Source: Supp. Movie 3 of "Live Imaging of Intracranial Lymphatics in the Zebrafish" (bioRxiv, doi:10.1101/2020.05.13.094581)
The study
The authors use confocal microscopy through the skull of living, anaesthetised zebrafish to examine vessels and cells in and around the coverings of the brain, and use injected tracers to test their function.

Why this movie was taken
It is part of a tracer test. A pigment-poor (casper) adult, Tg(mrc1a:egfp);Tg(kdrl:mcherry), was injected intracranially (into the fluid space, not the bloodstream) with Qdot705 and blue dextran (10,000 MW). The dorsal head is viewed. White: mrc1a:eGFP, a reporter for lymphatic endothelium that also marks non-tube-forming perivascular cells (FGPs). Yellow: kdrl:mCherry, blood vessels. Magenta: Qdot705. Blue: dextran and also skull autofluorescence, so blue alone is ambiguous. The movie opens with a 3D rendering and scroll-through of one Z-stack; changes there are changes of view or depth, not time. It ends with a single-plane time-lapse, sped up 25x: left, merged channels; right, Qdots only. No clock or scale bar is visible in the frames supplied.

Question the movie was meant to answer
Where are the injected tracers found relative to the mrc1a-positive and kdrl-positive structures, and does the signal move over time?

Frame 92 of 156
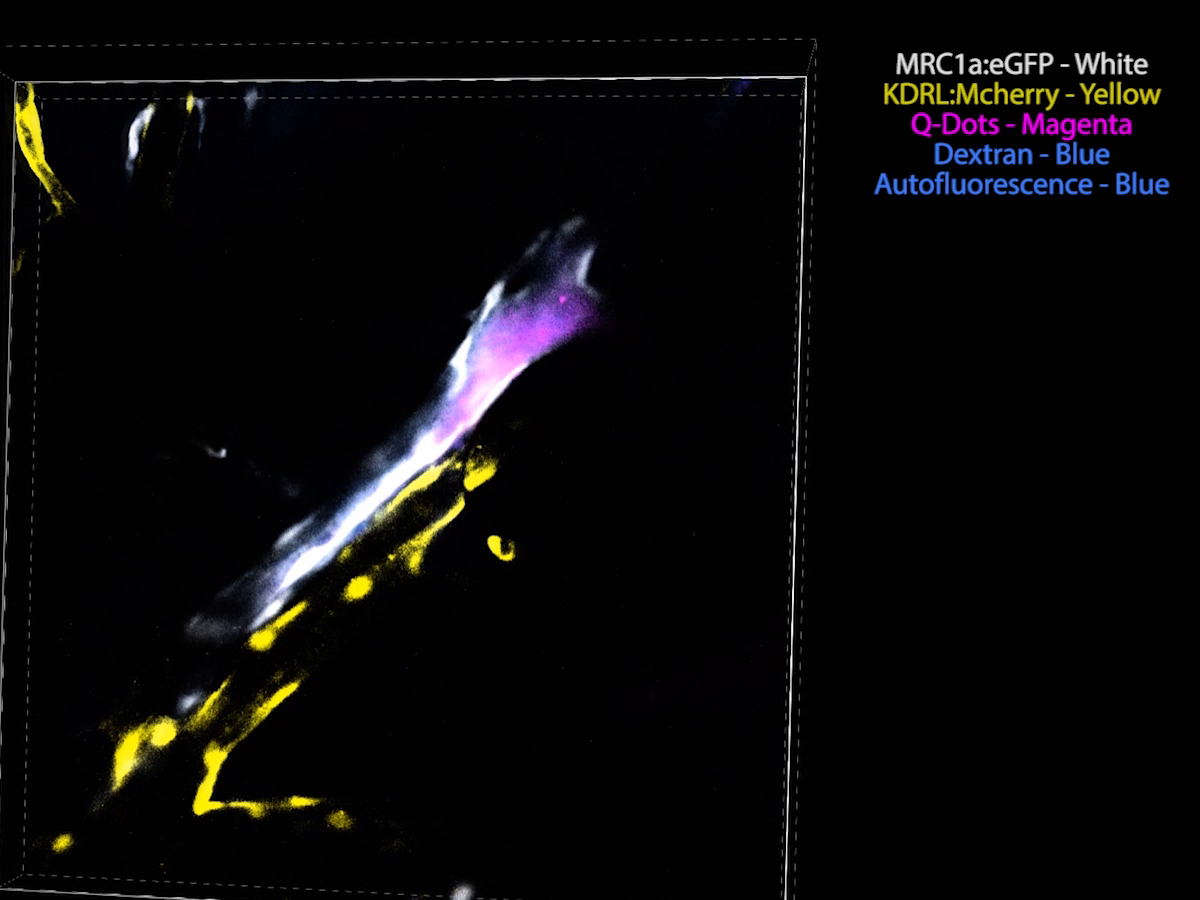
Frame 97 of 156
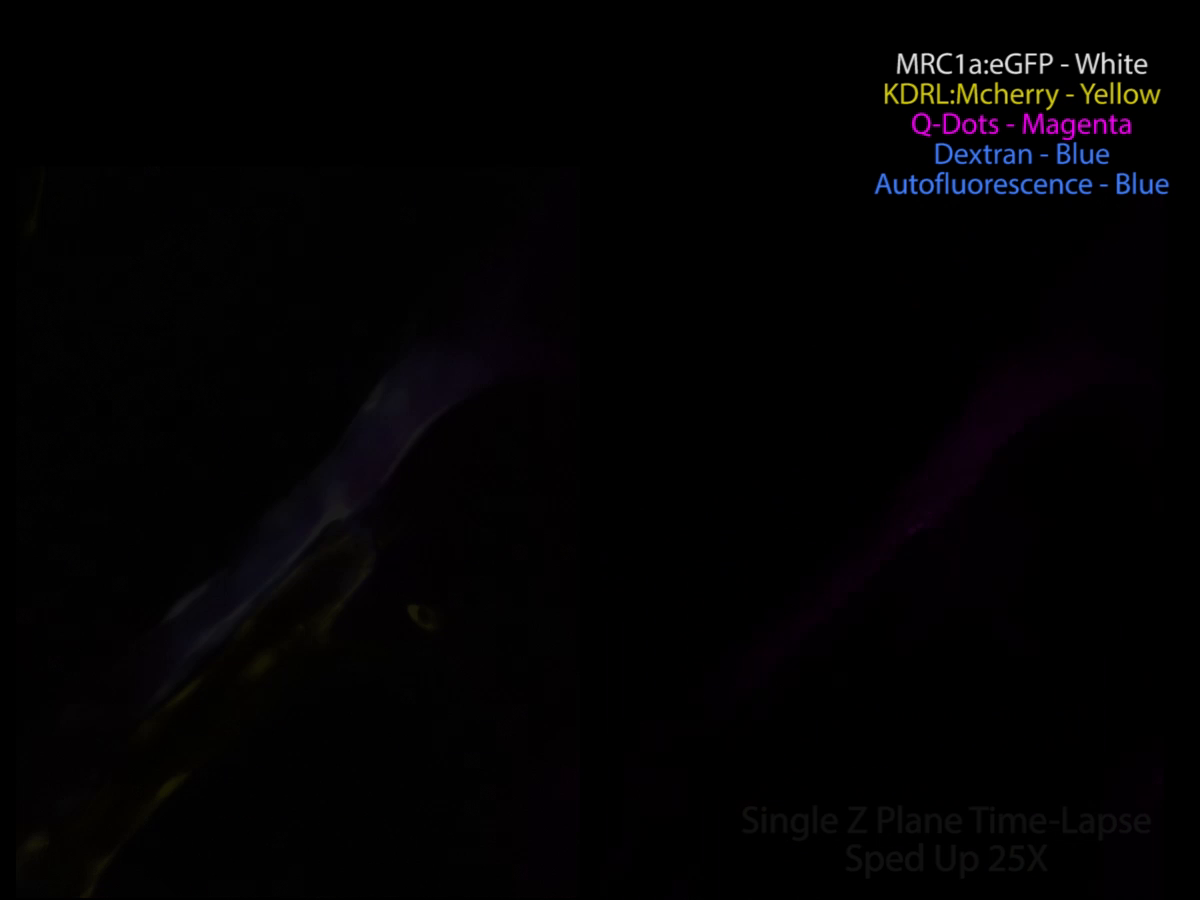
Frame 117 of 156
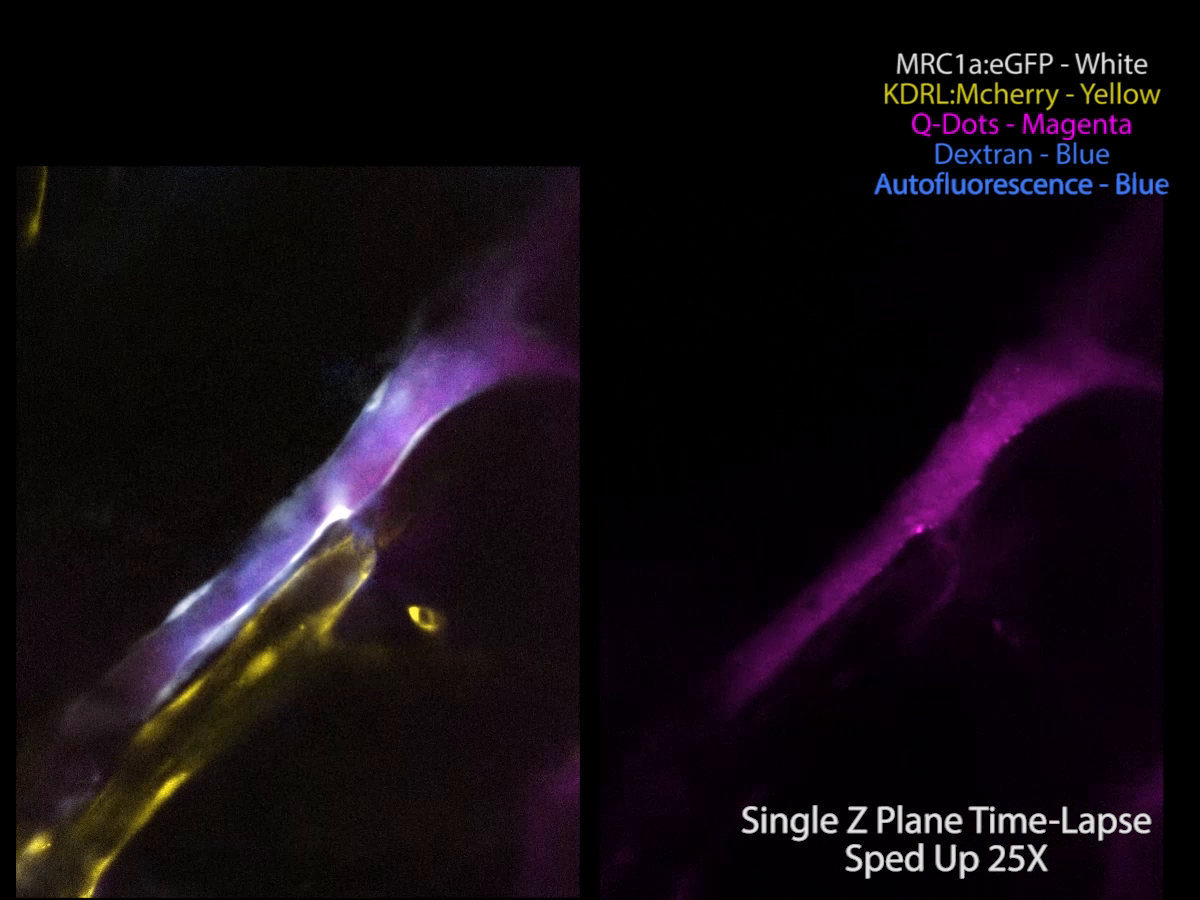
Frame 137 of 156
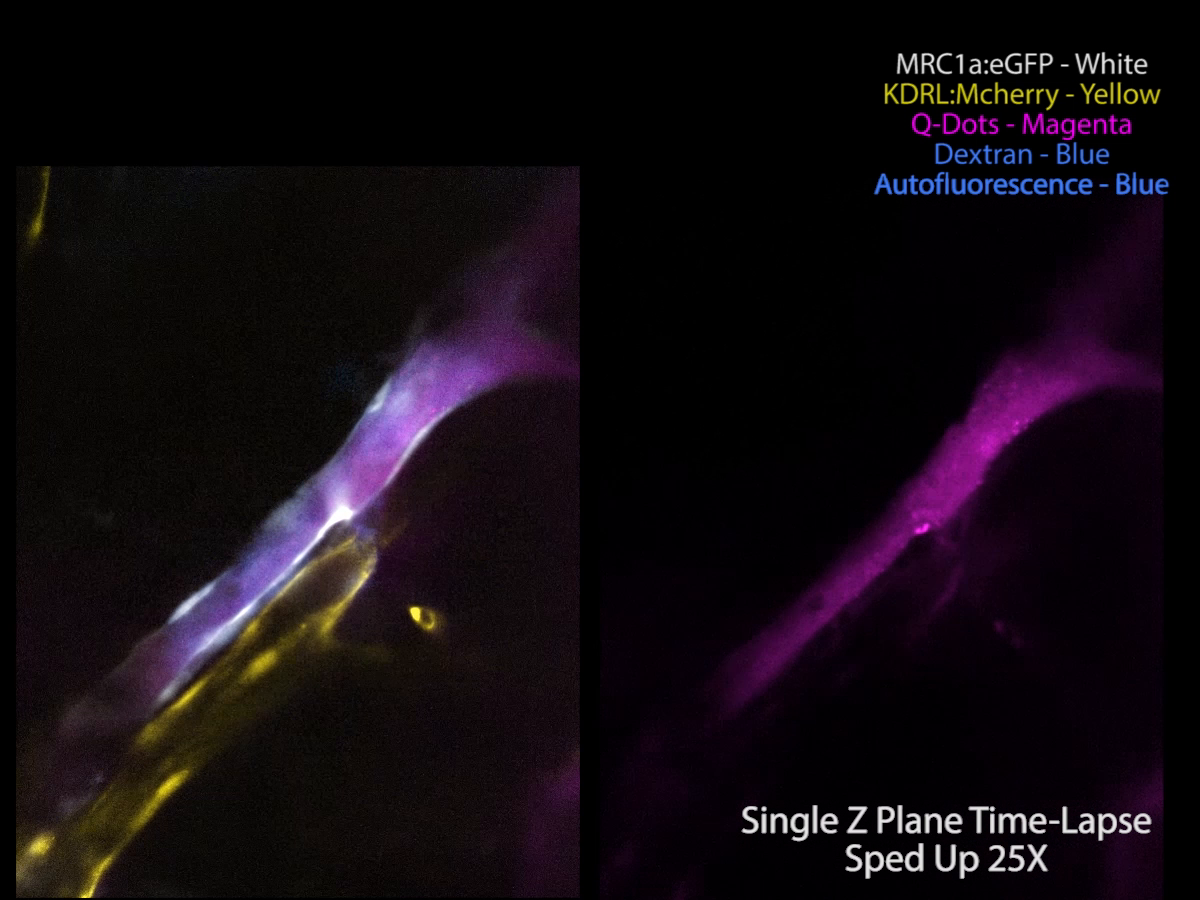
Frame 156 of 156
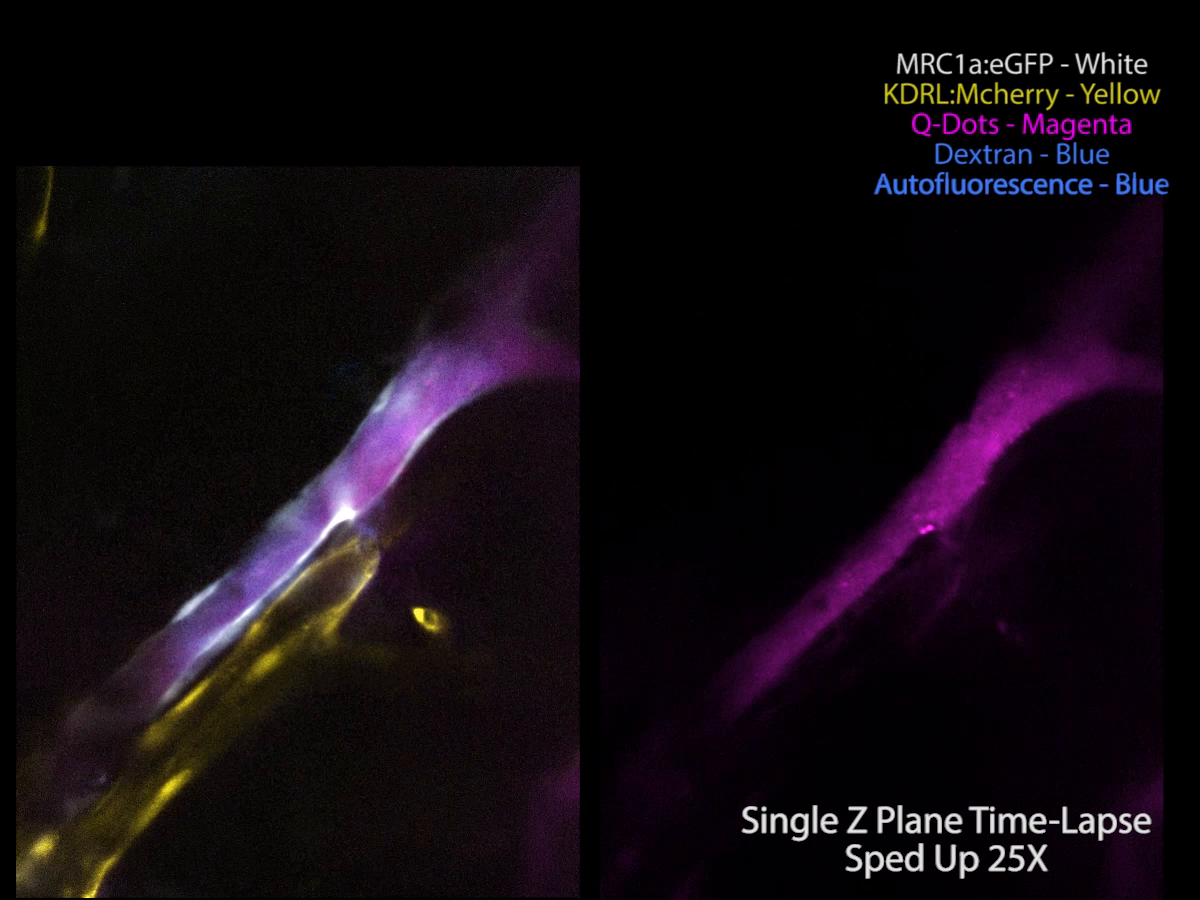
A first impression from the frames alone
Tracer from the fluid space fills one mrc1a-positive tube while the touching blood trunk stays almost empty. Seen: thin mrc1a-positive borders enclose a continuous Qdot column with matching blue signal, and the kdrl-outlined lumen alongside has no obvious Qdots. Established: lymphatics are expected to collect particles and fluid. Inference: this tube is a draining intracranial lymphatic rather than a row of FGPs, because the signal spans the lumen instead of forming cell-sized puncta. This answers the movie's location question, so its value is as a main result more than a surprise. The entry route and net export are not shown.

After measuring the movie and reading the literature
Injected tracer fills brain-covering lymphatic, not neighbouring blood vessel
In one adult zebrafish, particles put into the fluid around the brain fill a lymphatic tube while the blood vessel touching it stays almost empty, which is the result the authors themselves report and show.

In this one adult fish, particles placed in the fluid around the brain fill one mrc1a-positive tube, and the blood trunk touching it is almost empty. Qdot signal was higher in the tube than in the trunk lumen in 11 of 11 cuts, by 4.8-12 fold in display units (median 9.2), and this held under five panel alignments. Lumen signal was close to right-hand tissue background. The display is processed, so these are not concentrations.

Three results limit the claim. Both mrc1a walls were resolved around the Qdot peak in only 6 of 11 cuts. Near the trunk's tip, Qdot is 23-25 inside the outline and 40-45 along its edge. A lymphatic side branch lies there in Figure 3, so out-of-focus light and a thin outside layer are both possible. And the blue channel is weak evidence: in uninjected Movie 2, mrc1a-bright pixels are also bluer than their surroundings, under different display settings.

The reading as a lymphatic tube, not a row of perivascular scavenger cells, is still well supported. The tracer is a continuous band in a branching tube. Figure 3F-K shows both tracers in these same vessels, which is the same fish and not a repeat. Two separate experiments do help: Qdots in the blood leave the lymphatic dark, and a spinal injection fills mrc1a tubes in another fish. Figure 1 shows scavenger cells as separate cells in a deeper layer. In Movie 7 a similar tube carries neutrophils in a clear lumen. None of the three other movies opened contains tracer, so repetition in movies cannot be tested.

Transport is not shown. The tube is already full when the time-lapse begins. Its signal rises about 10 % while the plane drifts about 6 pixels. A drift-corrected kymograph gave zero displacement in two of three segments and an ambiguous weak 4-pixel peak in the third; planted motion was recovered in all three. Uniform flowing tracer would escape this test. Some bright specks shift position; what they are is unknown. Entry, injection pressure and export are untested.

This is not a new finding. The text reports labelling of lymphatics "without labelling of adjacent blood vessels", citing this movie, and the legend describes this plane. The journal version could not be opened; a later review describes the network, and Qdot drainage from mouse CSF to neck nodes was reported in 2013. The observation is real, correctly read, and the movie's headline result; as a discovery its interest is low.

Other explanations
1) Tracer in a space beside an mrc1a wall, not in the lumen: about 7 %. For: both walls resolved in only 6 of 11 cuts, free Qdot patches nearby, a weak Qdot line at the trunk tip, single planes. Against: sharp lower border at the mrc1a wall, branching outline matches.
2) Row of FGPs/BLECs that swallowed tracer: about 3 %. For: mrc1a-positive and take up tracers (PMC11561233); Fig. 3K has bright puncta. Against: continuous diffuse band in a branching tube; FGPs are separate cells (Fig. 1). Puncta may be uptake in wall cells or clumps as well as the diffuse fill.
3) Injection pressure or direct puncture helped fill it: perhaps 10-15 %, compatible with lymphatic identity, untested. Boluses of 36.8 nL; no pressure measurement found in passages read.
4) Blue autofluorescence: cannot make the Qdot band, may make part of the blue. In uninjected Movie 2, mrc1a-bright pixels have blue 121-123 against frame median 40-68, different display. This counts against using blue as separate proof.

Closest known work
Nearest: the source preprint, opened by DOI: same result, same vessels; nothing is left as new except my display-level ratios. Journal version PMC7790877 (Circ Res 2021, identified): could not be opened. PMC8067019, opened in passages: review describing this lymphatic network. PMC11561233, opened in passages: tracers in larval zebrafish CSF taken up inside BLECs; differs, those cells are not tubes. PMC3879644, opened in passages: Qdots in mouse CSF reach neck lymph nodes; differs in species and no vessel-level view. PMC5681558 and PMC5457137: not opened, abstract openings only.

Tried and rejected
Looked for bulk flow: the first kymograph was poorly drift-corrected because label text was in the crop; repeated with text excluded and a planted-motion control: no motion found in 2 of 3 segments, lower segment ambiguous. Progressive filling: the about 10 % rise cannot be separated from drift or focus. Panel misregistration as cause of the empty trunk: rejected, ratios hold under five offsets. Movies 1 and 2 as blue control: different display settings and blue in mrc1a structures, so unresolved. Trunk-tip line as perivascular path: not separable from out-of-focus light.

